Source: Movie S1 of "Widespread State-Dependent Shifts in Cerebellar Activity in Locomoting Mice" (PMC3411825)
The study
The authors use two-photon calcium imaging and electrical recording in the cerebellum (vermis lobule IV/V) of awake, head-fixed mice that can rest or move on an air-cushioned ball, to study cell activity in different behavioural states and with airpuffs or claps.

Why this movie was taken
To show how the motion correction algorithm performs. Brain movement shifts the image; a 2D cross-correlation method calculates a whole-frame shift for each frame. Left panel ("Raw time series"): before correction, 64 µm (parasagittal) by 256 µm (mediolateral). Right panel ("Corrected time series"): same recording after correction, 60 by 248 µm. Greyscale is fluorescence. The caption does not name the cells, dye or mouse strain; the field size and text suggest molecular-layer imaging, probably with the calcium dye Oregon Green BAPTA-1/AM. The methods give about 35 ms per frame; this movie's timing and playback speed are not stated, and no clock is visible in the frames shown.

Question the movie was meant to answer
How does the image move from frame to frame before and after correction, and is any distortion left within single frames?

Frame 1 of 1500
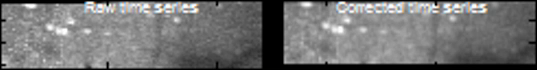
The tissue is the molecular layer of the cerebellar vermis (lobule IV/V), probably bulk-loaded with a calcium dye, in an awake mouse that can rest or walk. Here Purkinje cells spread flat dendritic trees in the parasagittal plane, across the short side of this field, while parallel fibres cross them mediolaterally, along its length. Interneurons and Bergmann glia fill the space between. Climbing-fibre input is known to drive calcium into Purkinje dendrites, so a loaded dendrite would brighten briefly; individual dendrites cannot be resolved here. The soft brain also moves within the skull, with posture, locomotion, breathing and pulse as likely drivers, and can carry a cell out of its measurement region and mimic a calcium change. The movie tests how much of that motion a whole-frame shift removes.

At this moment a cluster of compact bright bodies, roughly 5–7 µm across, stands out from dim neuropil. They are probably small somata or dye-rich debris, and make good landmarks. Their spacing matches in both panels, with a nearly uniform offset that cropping could explain. The dark zone at one edge may be a vessel's shadow or weak loading. One frame cannot reveal movement, behaviour or firing, so this serves as the positional baseline.

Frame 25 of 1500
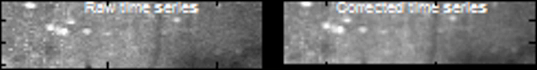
The tissue stays almost still over this interval, so the mouse is probably quiet, although its behaviour is not shown. The compact bright bodies keep their positions to within about a micrometre even in the raw series, and correction has little to remove. If each movie frame is one roughly 35 ms scan, this spans about 0.8 s, long enough for several heartbeats and usually a breath or more. Pulse and breathing would then be moving this tissue very little in the imaging plane, though brief jumps between the sampled frames could be missed.

A narrow dark band running parasagittally shows more clearly than at the start, and fainter bright strips parallel to it come and go. This is the orientation of Purkinje dendritic trees seen edge-on, so my earlier statement that no dendrites can be resolved may be too strong. The band could be an unloaded dendrite, a gap between trees or a small vessel. The strips could be brief dendritic calcium signals, but they barely exceed the flicker.

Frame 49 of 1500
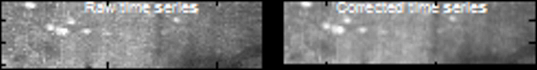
The dendritic layer switches on abruptly while the tissue is still at rest. Between frames 43 and 46 the neuropil on both sides of the parasagittal dark band brightens, and by 49 it is about 7% brighter than at 43 near the cluster side and about 9% brighter beyond the band, far above flicker. The increase is strongest in narrow strips running parasagittally, the arrangement of Purkinje dendritic trees. It is probably calcium entering many dendrites almost together, as climbing fibres are known to produce: each Purkinje dendrite shows a transient when its single climbing fibre fires, and neighbours often fire in synchrony [PMC4158287]. Parallel fibres, interneurons or glia could add to it.

Depth motion is an unlikely cause, because the bright bodies have moved by no more than about 0.2 µm and do not dim. One isolated strip also brightens at 37, as a single dendrite might.

The quiet tissue scarcely tests the correction. The parasagittal band itself stays dark and in place, which favours fixed anatomy, such as a vessel or a gap between trees.

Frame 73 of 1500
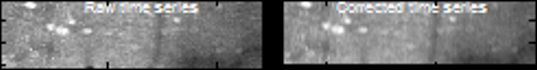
The dendritic signal stays high and the brain now begins to move, so activity leads displacement here. Neuropil brightness peaks around frames 61–64, roughly 8–9% above its level at 43, and has fallen by more than half at 73. The sustained glow probably sums many overlapping calcium transients in Purkinje dendrites, with interneurons or glia possibly contributing. Interneurons elsewhere raise calcium during walking [PMC7220378].

The tissue slides about 2 µm along the parasagittal axis, from about frame 55 to its furthest sampled point at 64, and is back near rest by 67, with about 0.5 µm of mediolateral shift. At 35 ms per frame that excursion lasts about 0.4 s. A limb or postural movement probably fits better than a heartbeat, because the glow began several frames earlier, but behaviour is unseen.

The corrected series holds the tissue within about 0.6 µm, so most motion is a rigid block shift. At 58 and 61, however, one cluster body sits 1–1.5 µm off its usual parasagittal spacing from its neighbours, well beyond its variation at rest. That residual is real, whether from local stretching, depth motion or movement during the scan.

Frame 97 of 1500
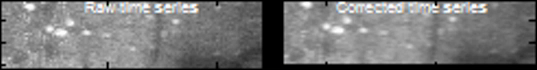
The brain swings through its resting position to the opposite side, the largest excursion so far. It dips again to about 1.4 µm on the earlier side at frame 76, then slides about 4 µm along the parasagittal axis to nearly 3 µm beyond rest at 94, and has recovered about 1.5 µm by 97. The mediolateral position reverses as well, by about 1 µm. At 35 ms per frame the swing takes about 0.6 s, slower than a mouse heartbeat. A postural or limb movement probably drives it, though behaviour is not shown.

The dendritic glow fades as this swing begins: neuropil is close to its earlier level by 85, apart from a brief flash near 91 on the cluster side of the band. Activity and brain position therefore follow different courses, which argues that the glow was not simply a change of focus.

The corrected series holds the tissue within about 0.6 µm, so most of the motion is rigid. One cluster body and the faint neighbour brighten with the displacement. Movement in depth probably brings more of them into focus, which an in-plane shift cannot undo.

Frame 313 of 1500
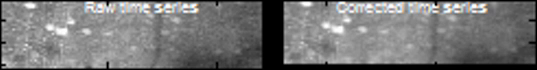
A second bout of activity and movement passes before the tissue comes to rest. Neuropil brightens again between about frames 110 and 163. The tissue jitters, then swings about 3 µm parasagittally, from 0.7 µm on one side at 157 to just over 2 µm on the other at 175, with nearly 2 µm of mediolateral reversal. As in the first bout, the glow ends as the large shift begins, although a strong flash returns at 190. This repeated order suggests a movement bout with dendritic and perhaps interneuron calcium, followed by a change of posture, but behaviour is unseen.

Recovery is slower than displacement: the tissue eases back until about 245, over 2 s at 35 ms per frame, then stays within about 0.2 µm of its starting position to 313. The displacement is elastic.

At 253, in this quiet period, the neuropil brightens by about 2.5% across most of the field and fades within about 0.3 s, with the tissue still. Motion cannot easily explain that. It is probably a synchronous calcium event in many Purkinje dendrites, as near-simultaneous climbing-fibre input would give. The bright specks near the cluster are unreliable, because video compression could make them.

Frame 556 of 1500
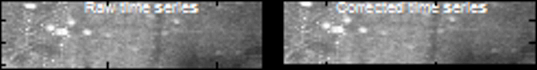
Bouts of dendritic activity and brain movement resume after a quiet start. A weak flash at frames 355–358 comes first, then neuropil brightens from about 370 to 415 and again from 448 to 505, by roughly 5–6%. During each glow the tissue jitters near rest, reaching about 1.5 µm on one side at 403. As each glow ends it slides nearly 3 µm parasagittally the other way, furthest near 430 and 520, then eases back over about 1 s. By 556 it lies about 0.5 µm from rest. The order matches the earlier bouts and suggests repeated limb or trunk movement, though behaviour is unseen.

A strip about 5 µm wide beside the parasagittal band stays bright from about 383 to 520, through several positions, along the visible depth of the field. It is probably one dendrite with sustained calcium, though a change in local focus is possible.

The compact bodies behave differently. As the tissue starts to shift near 425–440 and at 508, the isolated body dims while its faint neighbour and one cluster body brighten. By 520, still fully displaced, the isolated body has recovered. Opposite changes tied to movement probably mean a brief depth shift.

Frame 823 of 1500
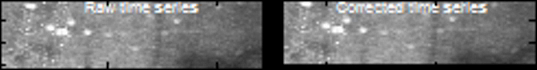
The same cycle repeats three times. Neuropil brightens suddenly at about frames 559, 652 and 730, by 4–8%, strongest in parasagittal strips, and stays raised for 1–2 s at 35 ms per frame. This is probably calcium in many Purkinje dendrites, with interneurons or glia possibly adding to the sustained part. The tissue jitters and drifts up to about 1 µm mediolaterally while the glow lasts. As it ends, the tissue slides about 3 µm parasagittally, with furthest points at 613, 688 and 787, and eases back more slowly. By 823 it is about 0.6 µm from rest. Repeated limb or postural movement probably drives this, though behaviour is unseen.

Position does not set neuropil brightness: near the same resting position it is high during a bout and low between bouts. Focus change therefore explains it poorly.

The compact bodies do follow movement. At 685, as one shift begins, the isolated body almost vanishes while its faint neighbour reaches its brightest, and both are near normal again within 0.1–0.2 s. A brief plunge in depth probably causes this, which in-plane correction cannot undo. Correction still holds the field within about 0.8 µm.

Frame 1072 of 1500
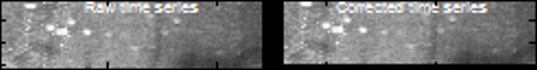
Two last cycles of activity and movement run their course, then the brain relaxes. Neuropil glows from about frame 835 to 877 and from 918 to 961, up to about 9% above its quiet level, while the tissue jitters and drifts up to about 1.7 µm mediolaterally. Each glow ends as the tissue slides to about 2.4 µm parasagittally, at 889 and 970. The repeated order again suggests movement bouts followed by a postural shift, though behaviour is unseen.

After the second shift the tissue stays nearly 2 µm off until about 995, then creeps back. It is still about 0.8–1 µm from rest at 1012 and about 0.4 µm at 1072. Recovery this slow could come from viscoelastic tissue, gradual easing of posture or a changing blood volume.

The strip beside the parasagittal band brightens again from about 860 to 1000, spanning the glow, the shift and the early recovery. A dendrite with sustained calcium would fit, although a small focus change is possible.

Bright specks at near-regular 4–5 µm intervals around the cluster look like resampling or compression, so they are poor evidence of structure.

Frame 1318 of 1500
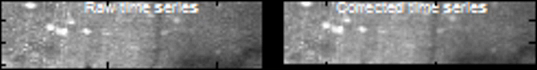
The cerebellum is quiet but not silent. The tissue finishes creeping home, from about 0.4 µm off at frame 1072 to within 0.2 µm by about 1140, and then barely moves. Against this stillness, neuropil brightens briefly at 1081, 1129 and 1213, by about 2–5% and on both sides of the parasagittal band, and at 1318 by about 2% on the cluster side only. Each flash rises between consecutive samples and fades within about 0.3 s at 35 ms per frame.

These are probably calcium transients shared by many Purkinje dendrites, as synchronous climbing-fibre input would produce. At 1213 the brightening is concentrated in parasagittal strips. The first three coincide with twitches of only 0.2–0.5 µm, perhaps a small body movement or startle, which are too small to explain the brightening easily. No stimulus is shown.

Between these flashes, single strips brighten on their own, including one about 5 µm wide that flickers on at about 1180–1215. Upward flickers shared by both ends of a strip far outnumber downward ones, as sparse calcium events would give.

The bright bodies keep their spacing to within about 0.3 µm, so correction has little to do.

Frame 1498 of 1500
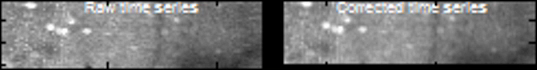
The brain ends the recording at rest, with the tissue within about 0.3 µm of its starting position, so the displacements seen earlier were elastic in the imaging plane. Correction has almost nothing to remove.

A new bright structure appears beyond the parasagittal band, near the dark edge. A curved patch 7–10 µm across begins to brighten at about frame 1385–1400, stands roughly 10% above its earlier level by about 1425 and stays bright to the end, over 2.5 s at 35 ms per frame. The tissue does not shift, and the small bodies beside it change little. It may be a cell or glial process with a slow, sustained calcium rise, because a dendritic spike would fade faster. A very local change in focus remains possible.

Elsewhere, single parasagittal strips flicker briefly, probably sparse calcium events in individual Purkinje dendrites, and a weak flash reaches the far side at 1483.

Depth may not have returned as exactly as position. Compared with the opening frames, the isolated body is about a fifth brighter and the body beyond the band about a quarter dimmer. The dark patch beside the cluster and the parasagittal band remain unchanged.

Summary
The molecular layer of an awake mouse's cerebellum is both moved by the body and active. At an assumed 35 ms per frame, the recording lasts about 52 s. The tissue rests until about frame 52 (2 s), moves until about 245 (9 s), rests until about 370 (13 s), moves in repeated bouts until about 970 (34 s), then creeps home by about 1140 (40 s) and stays quiet.

Nine bouts share one order. Neuropil brightens by roughly 4–9%, strongest in parasagittal strips shaped like Purkinje dendritic trees, while the tissue jitters. As the glow ends, the tissue slides 2–3 µm parasagittally, then relaxes slowly. The glow is probably calcium in Purkinje dendrites, with interneurons or glia possibly adding to it. It begins before the first displacement and differs between moments at the same tissue position, so focus change explains it poorly. Brief synchronous flashes also occur at rest. Limb or trunk movement, perhaps locomotion, probably drives the bouts, but behaviour is unseen.

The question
Before correction, the tissue moves mainly parasagittally, over a range of about 5 µm (2 µm one way, 3 µm the other), and nearly 3 µm mediolaterally. The largest swing, about 4 µm, falls between frames 76 and 94. Shifts reach their furthest points near 94, 175, 430, 520, 613, 688, 787, 889 and 970. After correction, the field stays within about 0.8 µm in the frames measured, so most motion is a rigid block shift.

Some distortion remains within single frames. Spacing between bright bodies departs by up to 1–1.5 µm during movement, well above its variation at rest. For one cluster body the error follows tissue position, which suggests stretch or depth motion; a part that does not follow position could come from movement during the scan. The movie does not separate these causes. Depth motion is clearest at 685, when the isolated body almost vanishes as its neighbour brightens.

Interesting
First, dendritic activity comes before the first brain movement. At frames 46–49 the field lights up while displacement is below 0.2 µm; the tissue first moves appreciably at about 52–58, 0.2–0.4 s later. Climbing fibres could signal movement onset or a triggering stimulus. In the paper's companion dendrite movie, most dendrites also light up as the mouse starts to move. I am confident of the order at this bout, not its cause; limb video and muscle recording would test it.

Second, the larger shifts recur between 430 and 970 every 75–100 frames, about 2.6–3.6 s, each starting as the glow ends. The shift may mark the end of a stepping bout or a change of posture. In the companion interneuron movie, fluorescence rises and falls with body movement, and interneurons elsewhere raise calcium during walking [PMC7220378]. The coupling is clear, its cause uncertain; ball speed recorded at the same time would show it.

Third, synchronous flashes at 253, 1081, 1129 and 1213 interrupt the quiet tissue, the last three with twitches of only 0.2–0.5 µm. Neighbouring Purkinje dendrites are known to share climbing-fibre events [PMC4158287]. A startle or small movement could trigger them. I am fairly confident they are calcium; a calcium-insensitive second dye would test it.

